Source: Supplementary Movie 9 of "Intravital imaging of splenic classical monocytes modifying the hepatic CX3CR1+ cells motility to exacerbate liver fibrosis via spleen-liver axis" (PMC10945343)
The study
The authors induce liver fibrosis in mice by repeated injections of carbon tetrachloride (CCl4), with oil-injected mice as controls, and use intravital imaging to study where CX3CR1+ cells of spleen and liver are and how they move.

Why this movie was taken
To watch labelled CX3CR1+ cells in the living, exposed spleen. In CX3CR1-KikGR mice, CX3CR1+ cells carry a protein that changes from green to red under 405 nm light; the spleen was illuminated, and the paper describes spleen imaging 0.5 h later. Green: unconverted cells (KikGreen). Red: photoconverted cells (KikRed). Blue: splenic vessels, labelled with anti-CD31-AF647. Left panel: Oil-treated mouse; right panel: CCl4-treated mouse. A white arrow marks a KikRed+ cell. Spinning disk confocal, 20x objective. Each panel has its own clock, apparently min:s: Oil 00:00 to 06:51, CCl4 00:00 to 05:12, over 15 frames. Scale bars 20 µm.

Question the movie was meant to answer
How do photoconverted CX3CR1+ cells in the spleen behave in relation to the vessels over several minutes, in Oil- and CCl4-treated mice?

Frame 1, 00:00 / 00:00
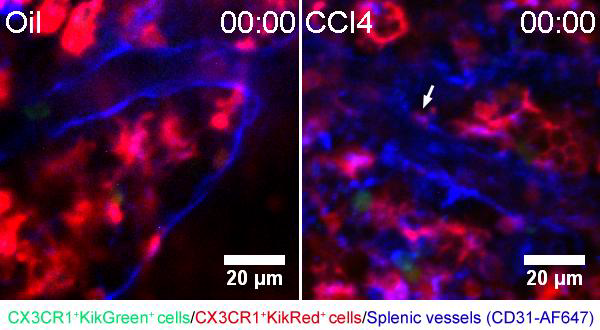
The spleen stores monocytes as well as filtering blood. Its CX3CR1+ population includes monocytes, along with some macrophages and dendritic cells, which sit in the pulp between thin-walled vessels. From other work, splenic monocytes can cross the endothelium into venous blood, which drains through the portal vein to the liver. Photoconversion tags cells that were in the illuminated spleen, so the experiment can ask whether these tagged cells stay in the tissue, crawl along vessels or enter them, and whether CCl4 injury changes that.

Conversion has worked well: KikRed cells dominate both spleens, and the few faint KikGreen cells are either incompletely converted or newly arrived. In the Oil mouse, CD31 outlines smooth endothelial walls around a lumen roughly 15 µm wide. Most KikRed cells lie clustered in the pulp outside it, with a few pressed against the endothelium. In the CCl4 mouse, CD31 is patchier around an obliquely running vessel, though imaging plane could explain this as well as injury. Some KikRed signal there forms a honeycomb, probably processes or cell bodies wrapped around unlabelled cells. The arrowed KikRed cell is small and lies at the vessel's edge, a position compatible with adhesion, crawling or crossing; one frame cannot separate these.

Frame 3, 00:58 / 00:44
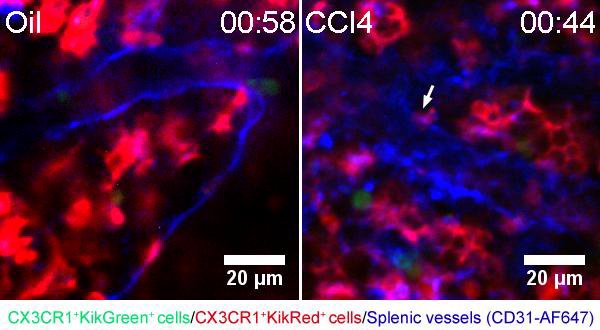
Most photoconverted cells hold their ground while reshaping, and the clearest travel belongs to unconverted cells. In the Oil spleen, a faint KikGreen cell at the vessel's edge shifts about 10 µm along it in under a minute, in steps of 4–6 µm. If this is one cell, its pace fits crawling on endothelium: monocytes patrol venules elsewhere at roughly 9–19 µm/min (PMC5742122), far slower than free flow. A fainter KikGreen patch lies inside the lumen at 00:29, and at 00:58 an elongated KikGreen cell sits at the vessel's bend, nearly 30 µm farther along. Blood may have carried one cell there, or a second rose into the plane. These positions favour recent arrival, whereas a KikGreen spot that also carries KikRed stays put in the pulp, as a partly converted resident would.

KikRed cells in the Oil pulp extend and withdraw arms without leaving, as tissue-sampling phagocytes would, and one stays stretched along the endothelium. In the CCl4 spleen, the arrowed KikRed cell remains at the vessel margin, changing outline slightly: retention or slow adhesion, with no crossing yet. The honeycomb also persists, suggesting resident cells, while the altered CD31 patches may reflect a small focus shift.

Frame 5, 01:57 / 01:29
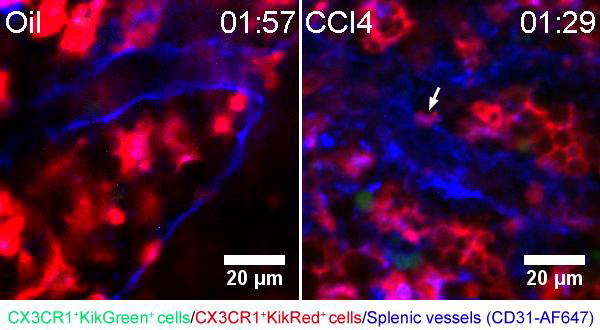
A photoconverted cell is now the clearest mover, so mobility in the Oil spleen is shared by KikRed and KikGreen cells. By 01:28 a rod-like KikRed cell has appeared beyond the vessel's bend, and by 01:57 what is probably the same cell has advanced about 3 µm toward the bend and put out irregular protrusions. Staying for two frames and changing shape suggests crawling rather than free flow. It lies on the luminal side of the CD31-lined wall, though one optical plane cannot prove it is in blood. The KikGreen cell at the bend has gone, so its stay was brief. A dim KikGreen cell shows at 01:57 inside the vessel upstream of the bend, about 4 µm from the wall, so unconverted cells are still passing through this vessel.

Inside the bend, two KikRed cells draw in their extensions and become compact, separate bodies, perhaps between bouts of probing, without crossing the endothelium.

In the CCl4 spleen, the arrowed KikRed cell has moved less than 1 µm and broadened slightly, which favours firm retention at the vessel margin. The honeycomb keeps its place while its outlines change a little.

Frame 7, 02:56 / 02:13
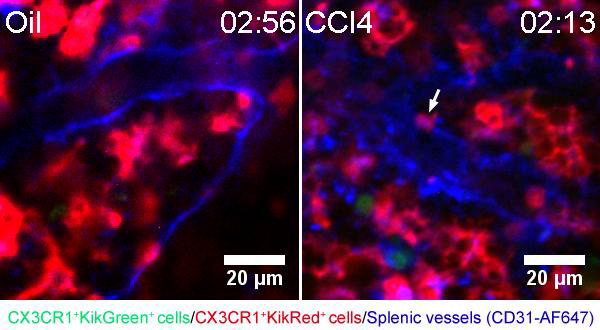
The mobile KikRed cell in the Oil spleen keeps migrating beyond the vessel's bend, about 10 µm in a minute. It splits into two lobes midway, then becomes compact and dimmer. This stop-and-reshape movement fits amoeboid crawling, in which actin-driven protrusions lead and the body follows. It passes around the bend rather than through the endothelium, and the dimming suggests a change in depth. Meanwhile the dim KikGreen cell stays inside the upstream vessel, about 6 µm from the wall, and shifts roughly 5 µm along it by 02:56, also a crawling pace.

The two compact KikRed cells inside the bend spread again: one elongates against the CD31 wall while its neighbour extends toward it. This supports pauses between bouts of probing, still without crossing. Another KikGreen cell becomes visible in the pulp, by migration or from another depth.

In the CCl4 spleen, the arrowed cell rounds slightly but stays within about 1 µm, so retention still fits best. A rounded KikRed cell farther along the vessel, apparently within its lumen, also holds its place as it brightens, by adhering there or coming into focus. Two KikGreen cells stay too, one reshaping, so lack of conversion alone does not mark a mobile cell.

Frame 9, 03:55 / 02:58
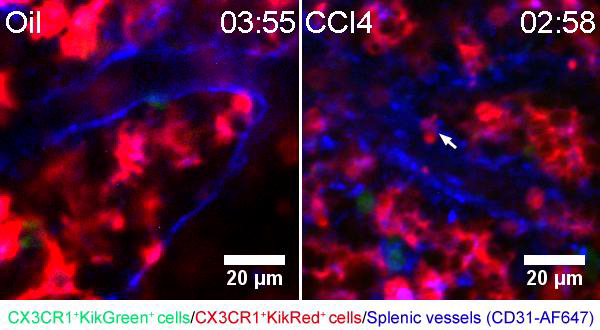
The arrowed KikRed cell in the CCl4 spleen stops merely holding its place and begins to push part of itself toward the vessel interior. A small bud forms on its lumen-facing side by 02:36. By 02:58 the bud is a brighter, rounded lobe 4–5 µm from the original body, which has become smaller and dimmer, with a narrow waist between them. The combined KikRed signal rises only modestly, which fits one monocyte squeezing through an endothelial gap, its contents probably driven into the leading lobe by actomyosin contraction. A protrusion along the wall or a second cell rising into focus remains possible, and full crossing is not shown. The minutes at the margin now look like a pause before movement.

In the Oil spleen, traffic appears to run the other way. The KikGreen cell from the vessel's interior flattens against the endothelium at 03:25 and straddles it at 03:55, part over CD31 and part on the pulp side, as a blood cell entering tissue would. Another KikGreen cell migrates about 12 µm through the pulp toward clustered KikRed cells. The mobile KikRed cell reaches the field's edge and is probably the dim body seen at 03:55, over 10 µm from the near wall, so it is not crawling on the endothelium visible here.

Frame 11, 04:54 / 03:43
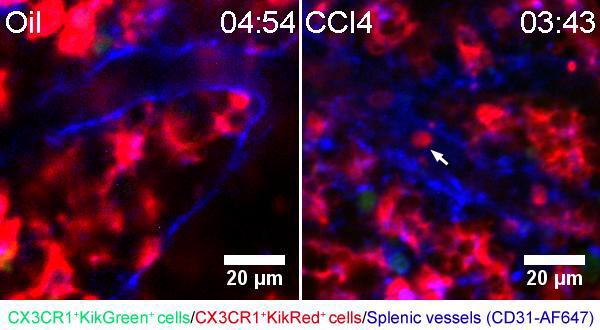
The arrowed KikRed cell in the CCl4 spleen finishes transferring its body into the leading lobe. By 03:20 the lobe holds nearly all the signal, close to the total seen before, and by 03:43 it is a compact, rounded cell about 6–7 µm across, shifted another 2 µm. This conservation strengthens the squeezing interpretation: probably the nucleus and cytoplasm passed the constriction and the rear was pulled in. A tiny KikRed spot stays near the wall, but a similar spot lay beside the cell from the first frame, so it need not be a shed fragment. The cell now overlaps much less CD31 and appears to lie inside the vessel, consistent with entry from the pulp, although a change in depth could contribute. It stays rather than washing away, suggesting adhesion or slow local flow.

In the Oil spleen, the KikGreen cell that straddled the endothelium lies about 3 µm to its pulp side at 04:24, completing an apparent passage from vessel to tissue, then fades by 04:54. A second KikGreen cell migrates about 8 µm against a KikRed cell until their signals overlap at the field's edge, and a third appears brightly beside another KikRed cell. A stellate KikRed cell draws one arm into a longer, thinner process; those inside the bend remain outside the endothelium.

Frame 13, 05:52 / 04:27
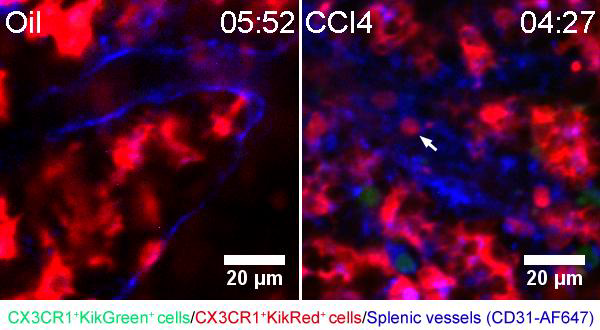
The arrowed KikRed cell in the CCl4 spleen now travels as one rounded body, leaving the site where it apparently squeezed through. It covers about 6 µm in 22 s by 04:05, roughly along the vessel's long axis, then stops: allowing for tissue drift, it shifts only about 1 µm more by 04:27. Nearby KikRed cells do not share the first movement, so tissue motion does not explain it. At 04:05 the cell again overlaps CD31, as though it had met the wall. A burst near 17 µm/min followed by arrest is far below typical free flow and fits crawling or intermittent adhesion inside the vessel, although sluggish local flow could also carry it. The cell dims as it moves, probably by changing depth, and its luminal position remains an inference. Clearance into the circulation is not shown.

In the Oil spleen, KikRed cells remodel in place: a stellate cell's long process breaks into beads and fades as another arm extends toward a neighbour, and the cells inside the bend stretch together against the endothelium without crossing. One KikGreen cell in the pulp passes beyond the field's edge and the other fades beside its KikRed neighbour, by migration or focus.

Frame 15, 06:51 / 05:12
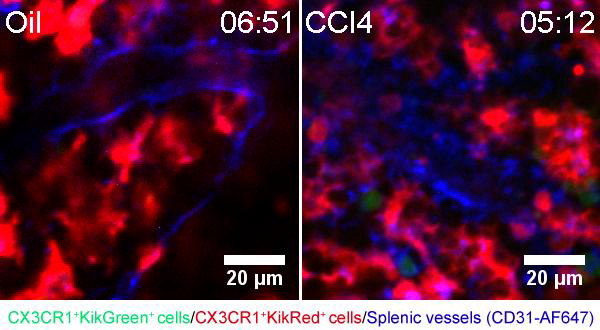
The arrowed KikRed cell in the CCl4 spleen leaves abruptly after a pause. It stays nearly still, round and steady in brightness until 04:50, then is gone by 05:12, when a faint rounded KikRed neighbour and both KikGreen cells are still visible. The other rounded KikRed cell in the vessel also remains, so the vessel does not lose all its cells at once. Loss of a single cell within 22 s fits adhesion giving way and blood carrying the cell off, the step that would let a splenic monocyte enter the venous blood draining to the liver. The lack of further dimming beforehand argues against slow sinking, but the CD31 pattern shifts again, so a quick move out of the plane remains possible; its departure was not caught directly.

In the Oil spleen, KikRed cells keep probing without entering the vessel. The stellate cell replaces its beaded process with a short, thick arm, and another cell extends a rod-like process toward the endothelium. The cells inside the bend draw back from the wall, while the one stretched along the endothelium stays. The fields differ in what is caught, but with one KikRed cell apparently exiting in CCl4 and a KikRed cell already moving in the Oil lumen, they cannot show that injury favours exit.

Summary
CX3CR1+ cells in the spleen form a largely settled population beside vessels that, from other work, drain toward the liver, with a few mobile cells moving in both directions. Most KikRed cells in both mice remain in the pulp, extending and withdrawing arms, as tissue-sampling phagocytes would. In the Oil mouse, cells inside the vessel's bend alternate between compact and spread shapes against the endothelium without crossing. One KikRed cell, apparently in the lumen, moves about 10 µm from 01:57 to 02:56 and is probably followed along the field's edge until 04:24. A KikGreen cell moves inside the vessel (01:57–02:56), straddles the endothelium at 03:55 and lies in the pulp at 04:24, apparently entering tissue. In the CCl4 mouse, the arrowed KikRed cell holds at the vessel margin until about 02:13, buds toward the lumen by 02:36, has two lobes at 02:58 and is one rounded body by 03:20. This suggests squeezing through endothelium, probably driven by actomyosin. It travels about 6 µm by 04:05, stays nearly still until 04:50, and is gone at 05:12, probably carried off by blood or moved out of the plane.

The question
The movie answers the question partly. In both mice, most photoconverted cells stay in the pulp or against vessel walls. In the CCl4 mouse, one KikRed cell apparently moves from the vessel margin into the lumen and then disappears: margin at 00:00–02:13, two lobes at 02:58, rounded and apparently luminal at 03:20–03:43, absent at 05:12. In the Oil mouse, no KikRed cell is seen crossing from 00:00 to 06:51, but one already travels on the luminal side, so presence in the vessel is not unique to CCl4; the crossing seen there is a KikGreen cell going inward. Crossings are inferred from one plane, the CCl4 field slowly changes depth, and detachment was not caught. One field per mouse cannot establish a treatment effect, nor show arrival in the liver.

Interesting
First, KikRed signal forms a honeycomb around unlabelled round spaces in the CCl4 pulp, clearest at 01:29. Phagocytes may be wrapping erythrocytes or lymphocytes, or red-cell precursors. Its later filling may reflect the change in depth. Confidence in the pattern is moderate, in its meaning low. Three-dimensional imaging with F4/80, Ter119 and B-cell labels would test this.

Second, the arrowed cell's body passes into its leading lobe (02:36–03:20) with total KikRed signal nearly conserved, then pauses twice as long as it travels. Its nucleus may limit passage and wall adhesion may delay release. Confidence is moderate for transfer, low for the causes. Fast z-stacks with nuclear and membrane labels, with or without myosin or integrin inhibition, would test both.

Third, a KikGreen cell appears to enter the Oil pulp from the vessel while most KikRed cells stay. Mobile KikGreen cells may be new arrivals from blood; stationary ones, including one in the Oil pulp with both signals and two in CCl4, may be incompletely converted. Confidence is moderate for the crossing, low for origins. Transferring labelled monocytes after conversion and tracking both populations would separate these.

